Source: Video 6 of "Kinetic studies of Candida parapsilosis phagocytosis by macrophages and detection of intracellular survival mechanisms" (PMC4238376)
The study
The authors use live cell video microscopy to compare how mouse and human macrophages deal with three Candida yeasts (C. parapsilosis, C. albicans, C. glabrata), following macrophage migration, engulfment of fungal cells and what happens afterwards.

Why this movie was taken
It is one of a set of example movies of single encounters between J774.1 mouse macrophages and live C. parapsilosis (strain CLIB 214, which can grow as yeast or pseudohyphae). The fungus carries GFP under a constitutive promoter (green); the macrophages are the unlabelled cells in the grey transmitted-light image. The methods describe LysoTracker Red for acidic compartments, but no red is evident in the first and last frames. Single panel, spinning disk confocal microscope, 40x oil objective, 37°C, 5% CO2, about 3 fungal cells per macrophage. The number at upper right is time in minutes, from 0 to 359, about 1 min per frame. Scale bar 10 µm.

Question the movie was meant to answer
What happens to the fungal cells and the macrophages they meet over the 6 h of co-incubation?

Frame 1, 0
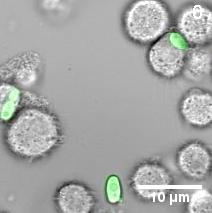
This is a contest between phagocyte and yeast. J774.1 macrophages recognise fungal wall sugars; in work on *C. albicans*, dectin-1 is the main receptor for unopsonised yeast and gathers with complement receptor 3 at the uptake site, while the mannose receptor joins the phagosome later [PMC2583056]. Actin-rich membrane then wraps the particle and seals it in a phagosome, which normally acidifies and fuses with lysosomes. *C. parapsilosis* can resist by surviving, budding inside the host or growing as pseudohyphae. Because its GFP is constitutive, the signal marks fungal cells and shows that they hold intact cytoplasm, but it does not report whether they have been engulfed. The six hours should show who finds whom, whether uptake succeeds, and whether fungus or host then multiplies or dies.

At the start, most macrophages are still rounded and granular, probably only loosely spread, yet fine projections and ruffles fringe several of them, including the large cell at the left, so their surface actin is already active. One oval yeast lies free between two macrophages. Another is wedged among clustered macrophages, overlapping the edge of one, so it is bound or partly engulfed. At the left margin, an elongated, two-lobed fungal body, probably a mother with its bud, lies within the outline of a macrophage and may already be internalised, though one focal plane cannot prove that.

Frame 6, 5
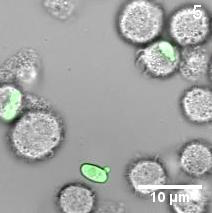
The macrophage in the upper cluster appears to be completing uptake of its yeast. At the start the yeast sat at the cell's edge, against its neighbours. Over five minutes it shifts inward relative to the host, which rounds up around it until the fungus lies inside the host's outline. This fits an actin-driven phagocytic cup closing and drawing its cargo in, though one focal plane cannot show that the phagosome has sealed. By minute 5 the same macrophage throws out curled ruffles on the side away from the yeast, so its actin machinery is still working, perhaps in macropinocytosis or the start of migration.

The free yeast carries a small bud, already hinted at in the first frame, so it was probably dividing before any capture. *Candida* yeasts cannot swim, so its turning and sliding probably reflect drift in the medium. Its bud comes close to a fringed macrophage around minute 2, but the yeast swings away uncaught. At the left margin, the two-lobed fungus stays within its host's outline, supporting internalisation.

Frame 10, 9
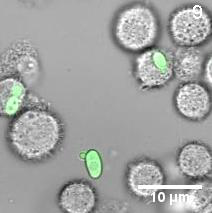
The upper macrophage now seems to hold its yeast fully inside. The fungus turns within the host and, by minute 9, host cytoplasm borders nearly all of it, where at minute 5 it still lay against the cell's edge. This strengthens the case for a closed phagosome, and the turning suggests cytoskeletal forces or host movement are repositioning the cargo. A small lobe at the yeast's inner end, probably a bud, is clearer now, but bringing it into focus could explain that as well as growth. The host's ruffles shift from its flank to the pole opposite the yeast as the cell moves slightly that way, which fits an actin-rich leading edge and a macrophage still motile after its meal.

At the left margin, the fungus now resolves into two similar-sized lobes joined at a neck, supporting a mother with a large daughter. The free budded yeast swings its lower end close to a macrophage around minute 8, yet remains uncaptured, so proximity has not produced stable binding.

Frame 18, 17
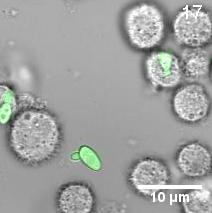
The free yeast is growing: its bud enlarges from a knob about 0.9 µm long at minute 5 to a clear oval of about 1.5 µm by minute 17, more than its turning alone would explain. In other yeasts, polarised actin cables deliver membrane and wall material to the bud, and this is probably happening here. Nearby macrophages still do not capture it, so the fungus gains time to multiply.

The yeast in the upper macrophage swings toward the host's edge around minutes 12 to 13, then turns until its narrower lobe points into the host. That lobe looks longer by minutes 16 to 17, perhaps because the bud is growing, but the blurred outline means tilt could explain it. The yeast's broad end again reaches the host's margin, yet open medium borders almost none of it, as expected if a tight phagosome is pressed against the cell's edge. The host carries it along. Its ruffles retract by minute 12 and a small protrusion returns by minute 16, so its cortical actin stays dynamic.

The macrophage at the left margin shifts outward with its two-lobed fungus still aboard.

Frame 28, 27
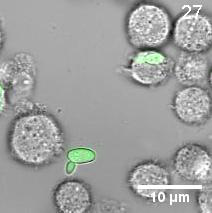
The upper macrophage is repositioning its catch while repolarising. A tapered protrusion extends from its lower side around minutes 19 to 20, shrinks, and by minute 24 another reaches out from its left flank. The yeast then swings quickly from upright to nearly flat along the host's upper margin by minute 27, its narrower lobe turning toward the same side as the protrusion. This could be the whole cell rolling with its cargo, or the cytoskeleton turning the phagosome as the front shifts. Either way, the fungus stays firmly held. Its second lobe now looks almost as large as the first, which suggests budding inside the host, though the turn may simply have brought it flat into focus.

The free yeast's bud has clearly lengthened, so division continues. It now drifts between two macrophages, close to both, with no cup or sustained contact visible.

The two-lobed fungus at the left margin is moving out of view, probably carried by its host.

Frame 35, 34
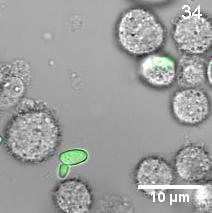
The upper macrophage folds away its front and rounds up with the yeast still aboard. Its left-flank protrusion shortens to a stub by minute 30 and is gone by minute 34, while the cell body shifts the opposite way, up against its neighbour. Rear retraction with migration toward that side would explain this, but so would weak adhesion and passive rolling. The fungus blurs into a cap along the host's upper side, and its two lobes can no longer be told apart. Because the host also turns bright and loses its sharp detail, the pair has probably tilted or lifted out of focus, so the blur is not evidence of digestion.

The free yeast rocks back and forth without settling, as an untethered cell would. It ends with its bud very near the lower macrophage, which extends no visible cup. Its bud grows little, if at all, over these seven minutes.

The two-lobed fungus has left view. GFP still flickers at both side margins, at the left perhaps from the same fungus in its drifting host.

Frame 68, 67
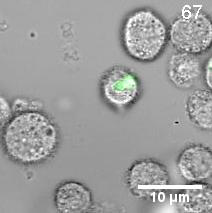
The macrophage leaves the cluster carrying its live yeast, so uptake has not immobilised it. It slips out from between its neighbours by minute 50, ruffling its surface, and by minute 56 has travelled roughly one cell diameter into open space. It then turns back slightly and rounds up. Actin-driven crawling probably powers this, although drift of a weakly attached cell could contribute.

The fungus has almost certainly budded inside its host. From minute 40 it sharpens again into a mother and a joined daughter, and by minutes 43 to 47 the daughter is about 2 µm long, where at minute 9 only a small knob was visible. That is close to the pace of the free yeast's bud, which reached about 2.2 µm by minute 34, so the macrophage has not obviously slowed this division. The pair spans almost the whole host around minutes 50 to 56, with cytoplasm along both flanks, so internalisation is likely and the fit is tight. Its GFP persists. It looks shorter by minute 67, probably because it has tilted.

The free budded yeast passes close by the lower macrophage around minute 40, then drifts out of view uncaught. The large macrophage at the left develops a round vacuole, perhaps a macropinosome.

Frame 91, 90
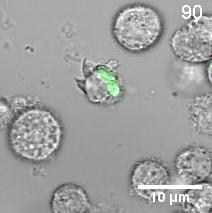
The macrophage switches from a rounded state to vigorous ruffling with its fungus still aboard. Up to minute 75 it stays compact, putting out only a brief, out-of-focus protrusion that appears first below and then above. From minute 78 it projects membrane again, and by minute 86 it has broadened, with ruffles around much of its edge. By minute 90 these have become pointed folds on the flank opposite the fungus. Renewed actin assembly at the cortex probably drives this, perhaps for spreading or macropinocytosis, since the cell makes little net progress.

The larger fungal lobe bulges past the main cell body at minutes 80 to 81 with a crisp outline, so only a thin layer of host, or briefly none, covered it there. As the host ruffles, its cytoplasm surrounds the lobe again by 85, and at minute 86 it extends past both ends of the fungus, the best evidence so far for full enclosure. The two lobes meet at a narrow neck, consistent with a mother and a well-grown bud. Both keep strong GFP, so there is no sign of fungal lysis.

The large macrophage's single vacuole gives way to a group: by minutes 82 to 90 several round vacuoles line the same side of the cell, which fits continued macropinocytosis.

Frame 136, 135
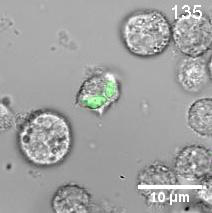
The captured fungus now bends at its neck to fit inside its host. Its two lobes lie nearly in line at minute 90, but by minutes 128 to 135 they meet at roughly a right angle and follow the curve of the host's margin, with host material along their outer side. This fits a mother and daughter joined at a flexible neck and pressed by a confining phagosome and cortex. At 131 and 135 faint GFP extends past the outer end of the larger lobe, perhaps a small new bud forming inside the host, though it is too blurred to be sure. Both lobes keep their GFP, so intact fungal cytoplasm persists after two hours of contact.

The macrophage cycles between activity and rest: its ruffles sweep to the fungus-bearing side by minute 98, retract to a smooth outline by 105, then return by 112 and again as pointed folds by 135. Its cortical actin is evidently still responsive, yet it makes little net progress. The upper neighbour briefly bulges toward it around minutes 112 to 120, then rounds up again with no visible fungal transfer.

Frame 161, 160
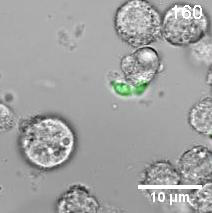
The macrophage expels its fungus alive, and very quickly. At minute 137 host material still borders both lobes all round; at 138 the outer end of the larger cell breaks through the host's edge; by 139 the whole chain lies along the outside. About a third to a half of the fungal outline now faces open medium, against less than a quarter at every earlier minute, and both cells gain the crisp edge and halo of a free yeast. This fits non-lytic expulsion, seen rarely for *C. albicans* hyphae in this same macrophage line, where it took about 40 minutes [PMC3430864]. In *Cryptococcus*, the phagosome fuses with the plasma membrane [PMC2920849]; nothing here labels that membrane. A fungus held in a deep, open pocket could also slip out this way.

The chain emerges with a third cell: a knob about 1 µm across, bearing GFP, sits on the larger cell's free tip at 139 to 142. So large a bud at exit probably began inside the host.

The host stays intact and motile. It ruffles on the side away from the fungus by 143 and 156 and moves about one cell diameter to its upper neighbour, towing the chain by the daughter cell, with faint granular material beside the mother. By 160 a smooth, clear dome swells at its leading pole, probably a bleb or blunt protrusion.

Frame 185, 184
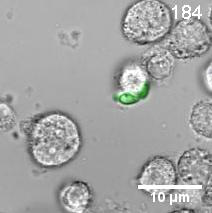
The expelled fungus stays tied to its host, and its new bud has almost stopped growing. The knob on the mother's free tip, about 1 µm across when it first showed at 139, is still only about that size at 166 to 176. The free yeast's bud more than doubled in length in a similar time, so division here is slow or paused, although its GFP persists.

The host's clear dome opens into a broad, angular sheet by 164 to 172, so it was more likely an active protrusion or a recovering bleb than a sign of death. Faint granular cytoplasm reaches past the mother cell at 172, probably a thin host sheet, but does not clearly enclose it. From 175 to 182 the host contracts and rounds over the daughter cell, which blurs within the host's outline while mother and bud stay outside. This could be an attempt to take it up again or simple overlap as the host lifts out of focus. It does not last: by 183 the daughter again lies curved along the host's margin with a dark edge. A smaller macrophage coming into focus moves up beside the host, with no visible fungal transfer.

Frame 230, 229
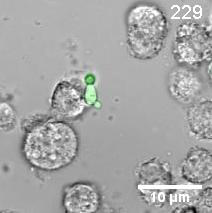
The fungus rides on the macrophage's outer surface, still alive, as a chain of three cells. By minute 199 the chain hangs along the host's edge, and by 229 its middle cell rests against the host while the other two project into the medium with no host cytoplasm visible around them. This fits a fungus that has been expelled but not released, held by receptors still bound to its wall or by a thin membrane fold. The knob at the tip is distinct at 195, 202, 218 and 229 and still only about 1 µm across. Strong GFP in the larger cells argues against fungal lysis.

The host spreads again by 192, ruffles on the side away from its cargo, and moves more than a cell diameter from the cluster by 214. It then rounds and turns back to meet the large macrophage by 229, with no fungal transfer visible. Its reversal and continued protrusions show a motile, responsive cell, while the fungus trails and swings like a tethered load.

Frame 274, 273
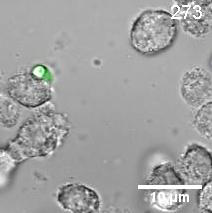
The macrophage keeps hold of its live fungus without engulfing it. By minute 236 the host has pulled back from the large macrophage, leaving the chain hanging between them with its lower tip touching the large cell. That contact ends by about 240 without capture. The chain stays with the first host and lies along its flank by 251 to 258, so a receptor-bound patch or thin membrane fold probably tethers it near its middle.

Between 258 and 266 the fungus swings over the host, blurring across its outline, and by 273 it sits tilted at the upper margin. Its GFP almost vanishes at 263 but is back by 265, so it left the focal plane rather than lysed. This could be host rolling or cortical actin flow dragging bound cargo; overlap in one focal plane does not show renewed engulfment. The small bud, still distinct at 251 and 258, has grown little.

The large macrophage loses its round shape from 251, pushes out a smooth, clear protrusion by 258, then ruffles and elongates by 273, consistent with renewed actin-driven spreading. From 264 a smooth, clear body swells beside it, joined to it by a bright bridge. It is either a motile neighbour squeezing in from outside the field or a large bleb of the macrophage itself.

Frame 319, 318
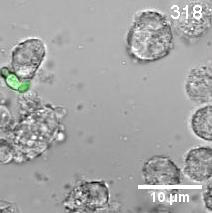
The macrophage still tows its live fungus, and the chain now swings from the front of its host to the rear. It sits at the host's upper edge until 288, slides down one flank by 303, and lies beneath the host by 318, when the cell has elongated and moved away from the large macrophage. Host rolling, or rearward flow of cortical actin dragging a bound patch, could produce this sweep. The chain touches the host only at its rear, which supports surface tethering rather than engulfment.

All three fungal cells resolve again at 318. The terminal bud is still only about 1.2 µm long and its GFP is dimmer, perhaps because it is thin or tilted, so growth remains slow without evidence of killing.

The large macrophage rounds up from 280 to 303, then becomes irregular by 318, with bright vesicle-like bodies inside and small rounded blebs at its edge. A smooth, clear body stays pressed to its lower side throughout, appears as two lobes by 306, and at 311 to 313 similar smooth lobes swell out around the macrophage's far side. A blebbing neighbour crawling beneath it would explain this, as would large blebs of the macrophage itself; death is not established. Its granular fold reaches close to the fungus, but no capture is visible.

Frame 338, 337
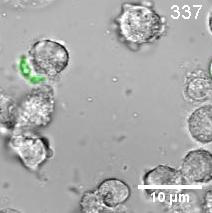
The macrophage strains away from its fungus but still does not shed it. After rounding at 324, the host is pinched into two lobes by 328, one against the chain and one reaching away. By 331 most of the body has shifted to the far side, with only a faint patch of host material beside the fungus. Actin-driven protrusion and cortical contraction probably pull the body forward while an adhesive patch holds the cargo behind. By 337 the host is round again and a gap has opened along part of the chain, so the tether may be thinning, though faint granular material still bridges it. Both large fungal cells keep GFP; the bud, clear at 322, is lost in the blur.

The large macrophage turns densely granular and extends its granular front to the fungus's lower end without visible capture. The smooth body that had been pressed beneath it slides out at its rear from about 330 and by 337 is a separate, angular shape, more likely a neighbour than a division product. The distant upper macrophage, smooth until 328, sprouts rounded blebs from 331 that cover it by 335, suggesting cortical activation or stress.

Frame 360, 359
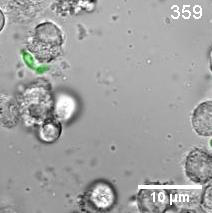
The encounter ends in stalemate: the macrophage still tethers a live fungus that it neither takes up again nor releases. The host ruffles and spreads by 341, lying broadly against the chain by 348, so the tether I thought might be thinning holds. It then contracts into a smooth outer lobe and a granular part facing the fungus, with faint material, perhaps a thin membrane sheet, beside the lower cell. The sharply outlined fungal cells show no obvious host cytoplasm around them. A small dim tip reappears at the upper end, probably the stalled bud, and persistent GFP argues against lysis.

The smooth neighbour of the large macrophage changes shape within a minute or two, pushing out clear or bright lobes at 342 to 345, and elongates by 352. One outline at 353 becomes two bodies at 354, a small round one and a larger one. So sudden a change without a visible, gradually deepening furrow suggests overlapping cells coming apart or a pinched-off lobe rather than cytokinesis; without a chromosome label I cannot decide.

The upper macrophage draws out a ragged, blebbed extension from 348 and largely leaves view, so its fate stays unknown.

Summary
Macrophages capture yeast by receptor binding and actin-driven engulfment. *C. parapsilosis* survives if its cytoplasm stays intact and it keeps budding, and constitutive GFP shows only the first of these. At 0 min one macrophage already holds a yeast at its edge, and by 9 min the fungus lies mostly within the host's outline. There it buds: a knob at 9 min is a daughter about 2 µm long by 43 to 47 min, close to the pace of a free yeast nearby. The macrophage leaves its cluster by about 56 min with the fungus aboard, then alternates between rounding and ruffling. At 137 min host material borders both bent lobes. At 138 min one end breaks through, and by 139 min the whole chain is outside, already carrying a third cell, a bud about 1 µm across. The host stays intact and motile. It tows the chain until 359 min without visibly re-engulfing or shedding it, and the bud hardly grows. A free yeast enlarged its bud by 27 min and drifted away uncaptured.

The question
The movie shows one outcome clearly: a fungus that has been held inside a macrophage, and has budded there, leaves alive while the host also survives. Open medium borders less than a quarter of the fungal outline at every minute to 138, usually less than a tenth, and a third to a half from 139 to 160 min. The authors' caption likewise calls this exocytosis of previously internalised cells with budding. In *C. albicans* such non-lytic expulsion was seen in under 1% of cases within 6 h [PMC3430864], so one example says nothing about how often it happens here. One focal plane without a membrane or acidity marker cannot prove that a sealed phagosome opened; at 80 to 81 min one lobe bulged out and was covered again, so a deep, open pocket remains possible. The fates of other fungi and macrophages were lost at the margins.

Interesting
First, expulsion takes only one to two minutes, yet the fungus then stays attached for over three and a half hours. Phagosome fusion with the plasma membrane would explain the speed, as shown for *Cryptococcus* [PMC2920849], and persistent receptor binding or a membrane fold the tether. I am fairly confident of the exit and unsure of the mechanism. A phagosome dye and a membrane dye with z-stacks, plus an impermeant wall stain that reaches only exposed fungus, would test it.

Second, the first daughter grew inside the host about as fast as the free yeast's bud, but the terminal bud stayed near 1 µm from 139 to about 322 min, after expulsion. Damage done in the phagosome may appear late, nutrients may have run short, or the tether may slow growth. With only two fungi, tilt and coarse resolution, confidence is moderate that growth stalled and low on why. Three-dimensional bud volumes in free, internalised and expelled fungi would test this.

Third, after expulsion the host often ruffles and moves on the side away from its cargo, especially from 143 to 214 min. The fungus may bias cortical polarity, though this could be chance; confidence is low to moderate. Imaging F-actin in hosts carrying fungi or inert beads, against empty cells, would separate these explanations.

